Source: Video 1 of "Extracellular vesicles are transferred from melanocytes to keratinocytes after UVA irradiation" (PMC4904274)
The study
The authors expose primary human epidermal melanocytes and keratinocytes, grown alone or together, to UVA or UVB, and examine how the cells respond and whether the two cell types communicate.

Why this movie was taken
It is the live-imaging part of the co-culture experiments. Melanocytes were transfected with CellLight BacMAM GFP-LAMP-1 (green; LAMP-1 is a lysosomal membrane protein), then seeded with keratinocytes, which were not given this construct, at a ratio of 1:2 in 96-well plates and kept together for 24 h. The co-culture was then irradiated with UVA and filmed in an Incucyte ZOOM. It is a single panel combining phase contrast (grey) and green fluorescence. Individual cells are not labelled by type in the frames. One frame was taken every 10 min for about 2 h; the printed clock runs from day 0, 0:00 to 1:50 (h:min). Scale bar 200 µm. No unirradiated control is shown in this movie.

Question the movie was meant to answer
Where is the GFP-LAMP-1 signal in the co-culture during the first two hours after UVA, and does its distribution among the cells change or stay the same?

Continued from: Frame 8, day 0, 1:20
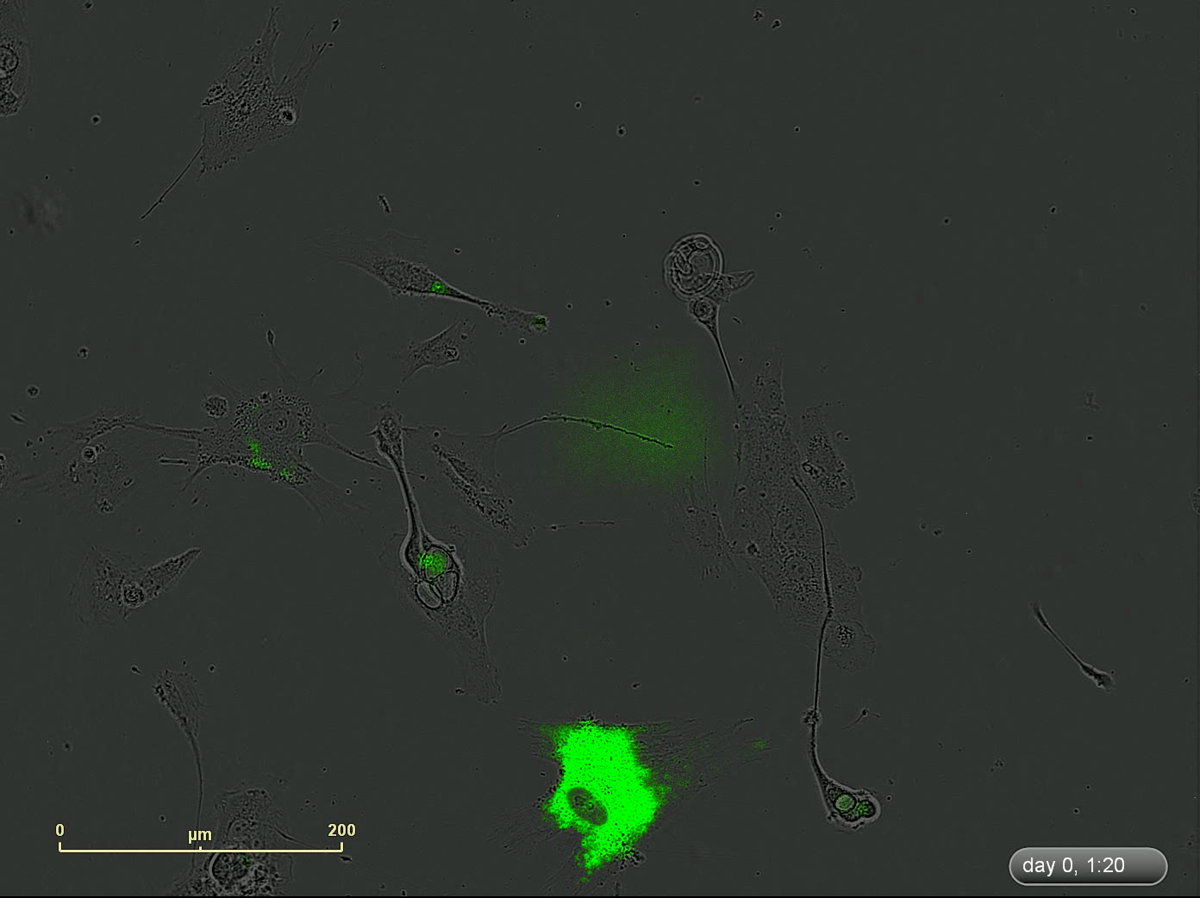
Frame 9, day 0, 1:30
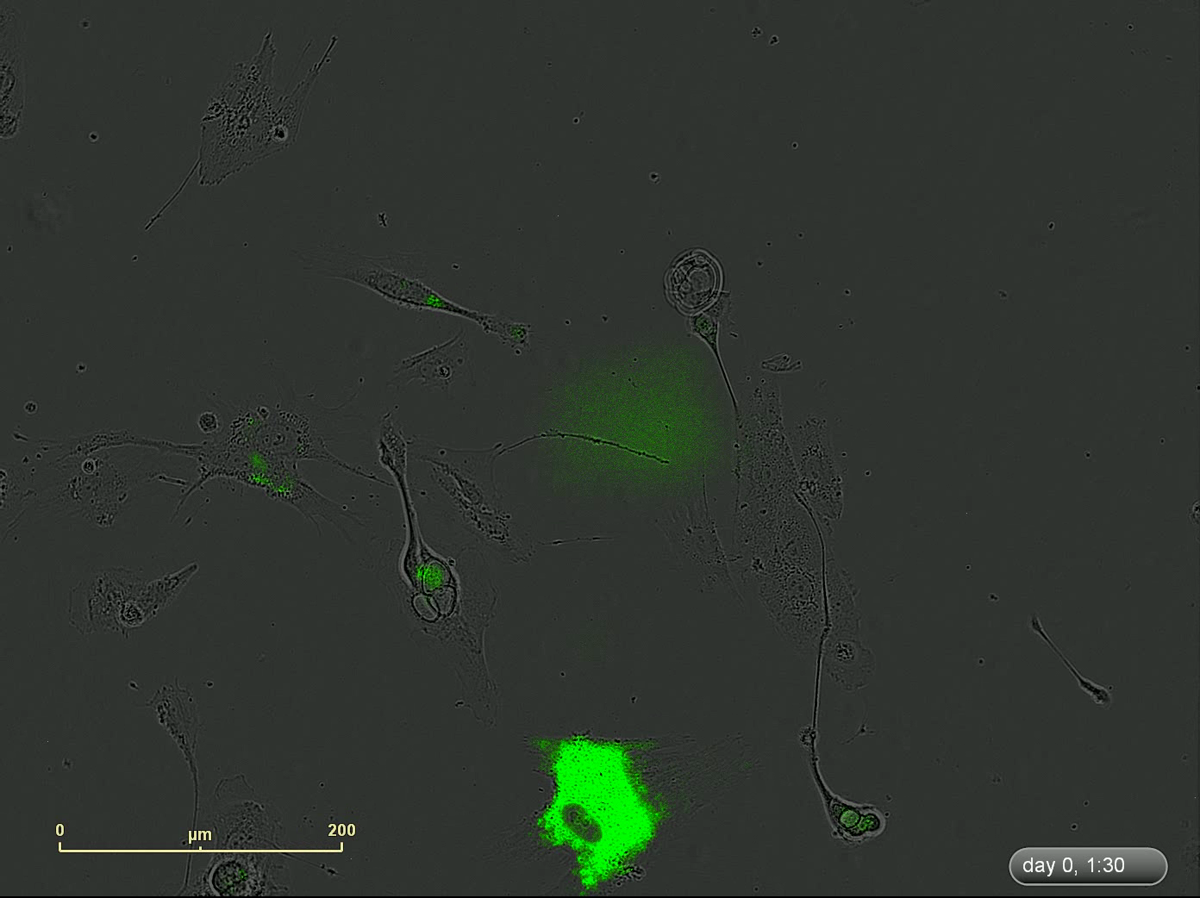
The bright cell's thin side extension loses most of its visible puncta, its signal falling to about a quarter of that ten minutes ago, with only a faint trace of the outermost group left. GFP-LAMP-1 meanwhile thickens in the lower process, remains in both upper corners, and the cell's total labelled area still grows slightly, so the loss is local. Lysosomes move both ways on microtubules (PMC9452499), so dynein may have carried some back inward, but a local focus change could equally hide dim ones in so thin a sheet. One frame cannot establish a reversal.

The small vacuolated cell beyond the extension now shows signal around and over more of its vacuoles, but nothing bridges the gap, so the lost puncta cannot be traced to it. Weak signal appears in the cell at the neck below the large rounded vacuole and spreads in the vacuolated cell at the field's edge. This shared link with vacuoles favours autofluorescence or dim endolysosomal labelling over contact transfer.

The haze stays fixed in the field although the cells shift by about 10 µm beneath it, so it is background in the light path, not floating labelled material. Its rise means that improved detection must explain part of the newly visible signal.

The spindle cell's tip retracts slightly further and broadens, its cluster loosening.

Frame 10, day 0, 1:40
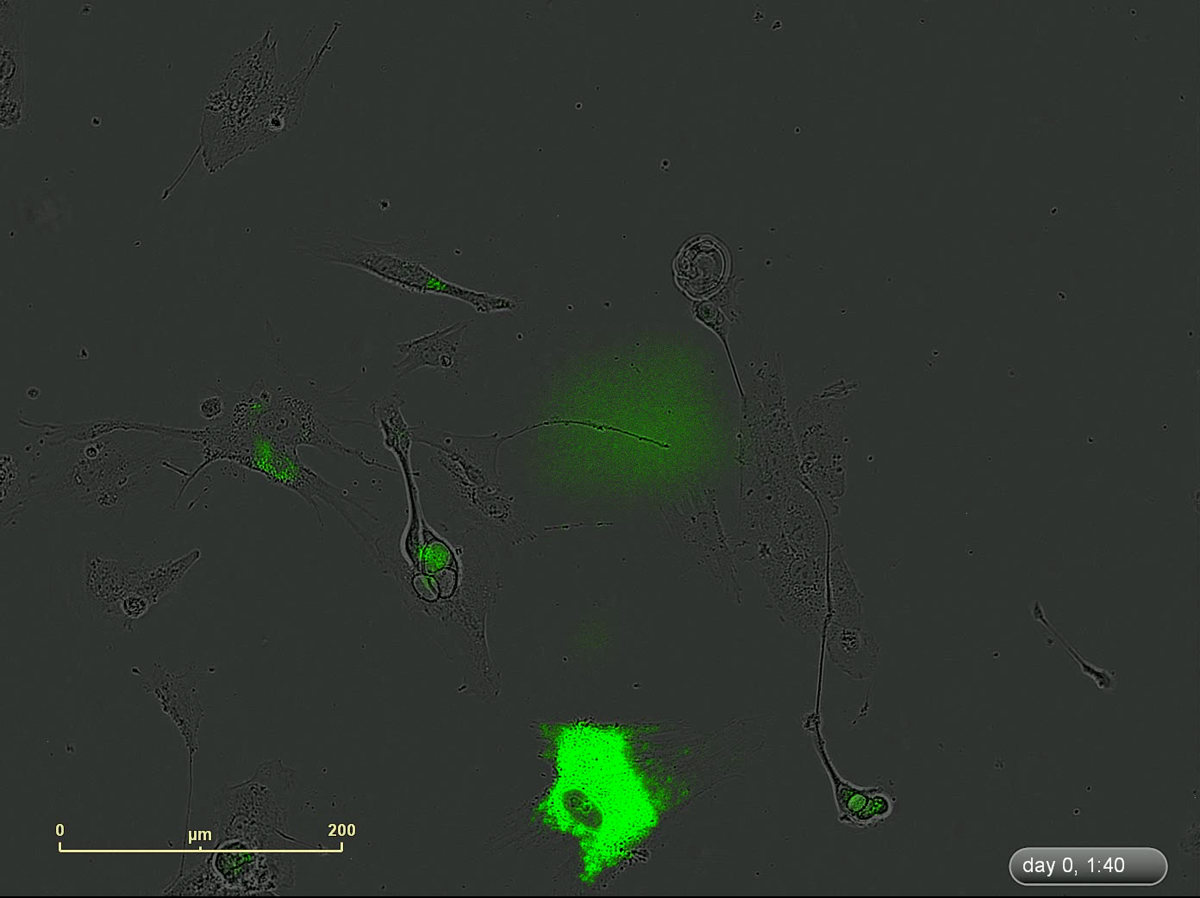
The bright cell's thin side extension shows GFP-LAMP-1 puncta again: those nearly absent ten minutes ago are scattered beyond the main mass, and the dense pool's edge on that flank looks looser. The brighter outermost group seen at 1:20 does not come back. Bidirectional transport along microtubules would fit, but the sharper nucleus suggests focus has shifted too, which could reveal dim puncta. They still stop short of any neighbour.

The spindle cell's tip has shortened by several more micrometres and nearly lost its cluster, while the one at the process base persists. The nearby cell at the neck below the large rounded vacuole dims in the same frame, so a local focus change may hide signal here; organelles moving back or dispersing is the alternative. There is no recipient at the tip.

The flattened cell's clusters merge into a fuller patch beside the nucleus. In the bipolar cell a streak strengthens along a lower vacuole, and the vacuoles of the small distant cell and of the cell at the field's edge brighten, strengthening the vacuole association without identifying its source. The large haze again stays put while the cells shift back, and a second faint haze is visible over cell-free ground near the bright cell; both are probably background, not transfer.

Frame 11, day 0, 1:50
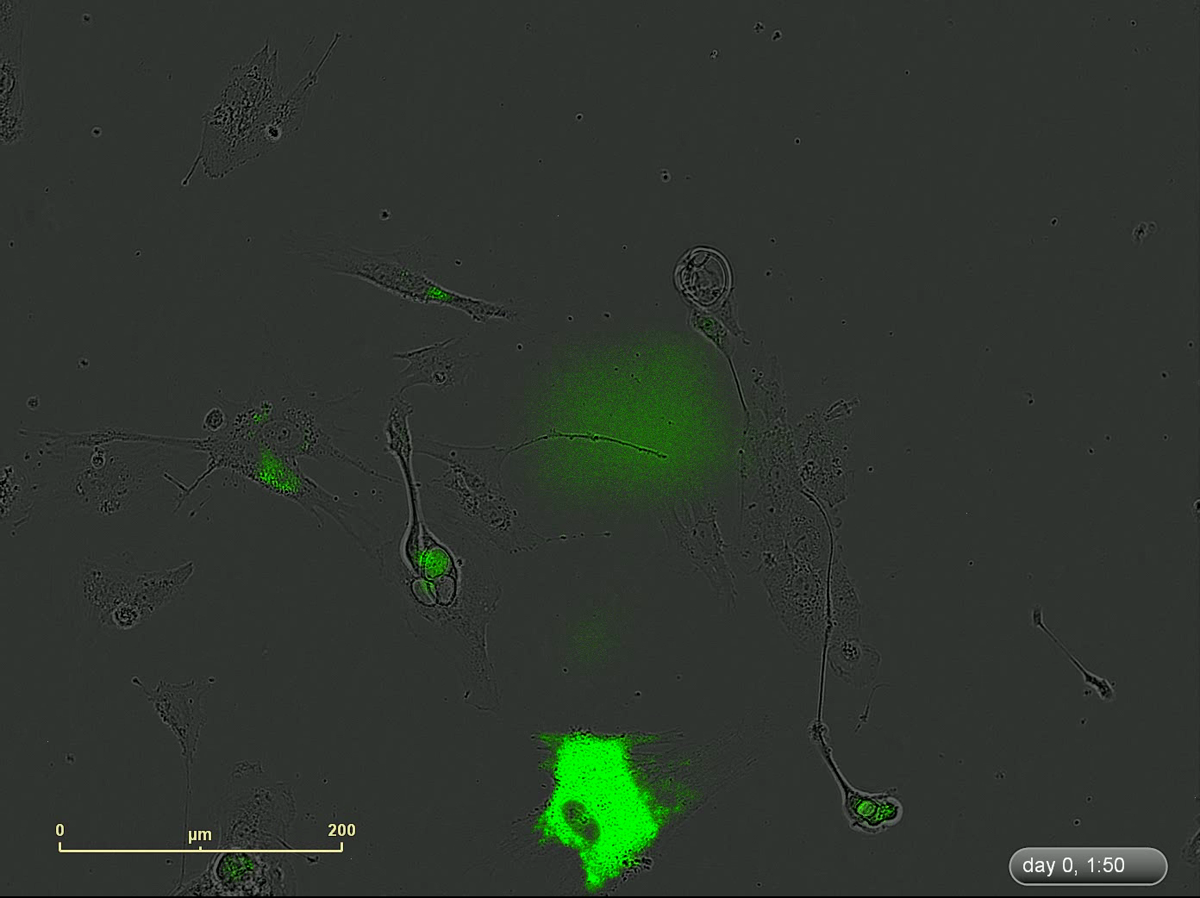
The bright cell keeps lysosomes in its thin side extension for a second frame, with GFP-LAMP-1 puncta now looser and slightly further out, so their return at 1:40 was more than flicker. The lower process ends in a denser cluster, while most of the compartment stays around the nucleus. None of it reaches a neighbour.

The bipolar cell's streak along a lower vacuole broadens into a wedge, and signal strengthens in the vacuolated cell near the scale bar and, after its dip, at the neck below the large rounded vacuole. This fits dim endolysosomal labelling or autofluorescence near vacuoles. The flattened cell's process still meets or crosses the bipolar cell without puncta along it.

Over the two hours, strong GFP-LAMP-1 stays in one cell while its detectable area grows nearly threefold, and weak signal emerges in six separated cells. The cell-free background haze rises over the same period, so part of this growth is probably dim fluorescence becoming visible rather than membrane moving. Other cells stay negative, so each positive one must hold some fluorescent source of its own, whether made, taken up or autofluorescent. No transfer is seen, though uptake of released vesicles cannot be excluded, and without an unirradiated control none of this can be assigned to UVA.

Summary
Melanocytes carry GFP-LAMP-1 in lysosomal and late endosomal membranes, which travel both ways along microtubules (PMC9452499) and can fuse with other endosomes or the plasma membrane. At 0:00 detectable signal is confined to one spread cell, presumably a transfected melanocyte, packed mainly to one side of its nucleus. Its detectable area grows in every frame, from about 1,900 to 5,500 µm², surrounding the nucleus by 0:30 and then entering the thin cytoplasm. Puncta in the side extension fade at 1:30 and reappear nearer the main mass by 1:40–1:50. Some lysosome movement is likely, but saturation, rising brightness and focus limit that reading.

Weak signal appears at 0:30 in a flattened, a bipolar and a spindle cell, at 0:50 in a small vacuolated cell, and by 1:30 in two more vacuolated cells. It strengthens as clusters beside nuclei or around and over vacuoles. A diffuse haze over cell-free ground rises alongside it and stays fixed in the field while the cells shift, so background in this channel is also rising. No puncta are seen crossing between cells. The cells stay attached and motile: the spindle cell shortens its tail around 1:10–1:40, the small vacuolated cell crawls away from the bright cell, and sheets and processes extend and retract, even in cells vacuolated at 0:00.

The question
The visible distribution changes. GFP-channel signal is detected in one cell at 0:00–0:20, in several from 0:30, and more strongly and widely by 1:50, while the brightest signal stays in the original cell. The movie does not establish that membrane moved between cells. Everything dimmer than a cutoff is blank, so the first cells may have been dim rather than negative, and the rising haze shows that detection or background changed too. That cannot be the whole cause, because many cells stay dark: the positive ones hold a source of their own, which could be dim expression, autofluorescence or vesicles taken up from the medium. Contact with the bright cell is not seen, so direct transfer from it is unlikely. Saturation hides any loss from that cell, cell types are unmarked, and without an unirradiated control UVA cannot be assigned as the cause. Compare 0:00, 0:30, 1:00 and 1:50.

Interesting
1. New signal favours vacuoles, clearest in the bipolar cell and the small cell beyond the side extension (0:50–1:50). Vacuoles may receive endocytosed vesicles or fuse with labelled lysosomes. The association is fairly clear, its source uncertain. Confocal imaging with fluorescent dextran, endocytosis inhibitors and untransfected controls would separate these from autofluorescence.

2. The bright cell's labelled area nearly triples. UVA-generated oxidants might alter lysosome positioning or encourage exocytosis; in dermal fibroblasts UVA raises both total and secreted LAMP-1 (PMC7600157). Redistribution is possible, a UVA cause speculative. Unsaturated z-stacks with sham irradiation, nocodazole and surface LAMP-1 staining would test it.

3. The bright cell, the weak cells and the cell-free haze all brighten over the same two hours. The haze is probably background near the optical centre, so a drift in illumination, medium fluorescence or display is likely. In the cells, GFP recovering from a reversible dark state, which light can induce (PMC4169462), might add to this if UVA had dimmed it; that is a guess. A cell-free well, untransfected co-cultures, raw intensities and a melanocyte-only culture filmed from before irradiation would separate these from vesicle uptake.

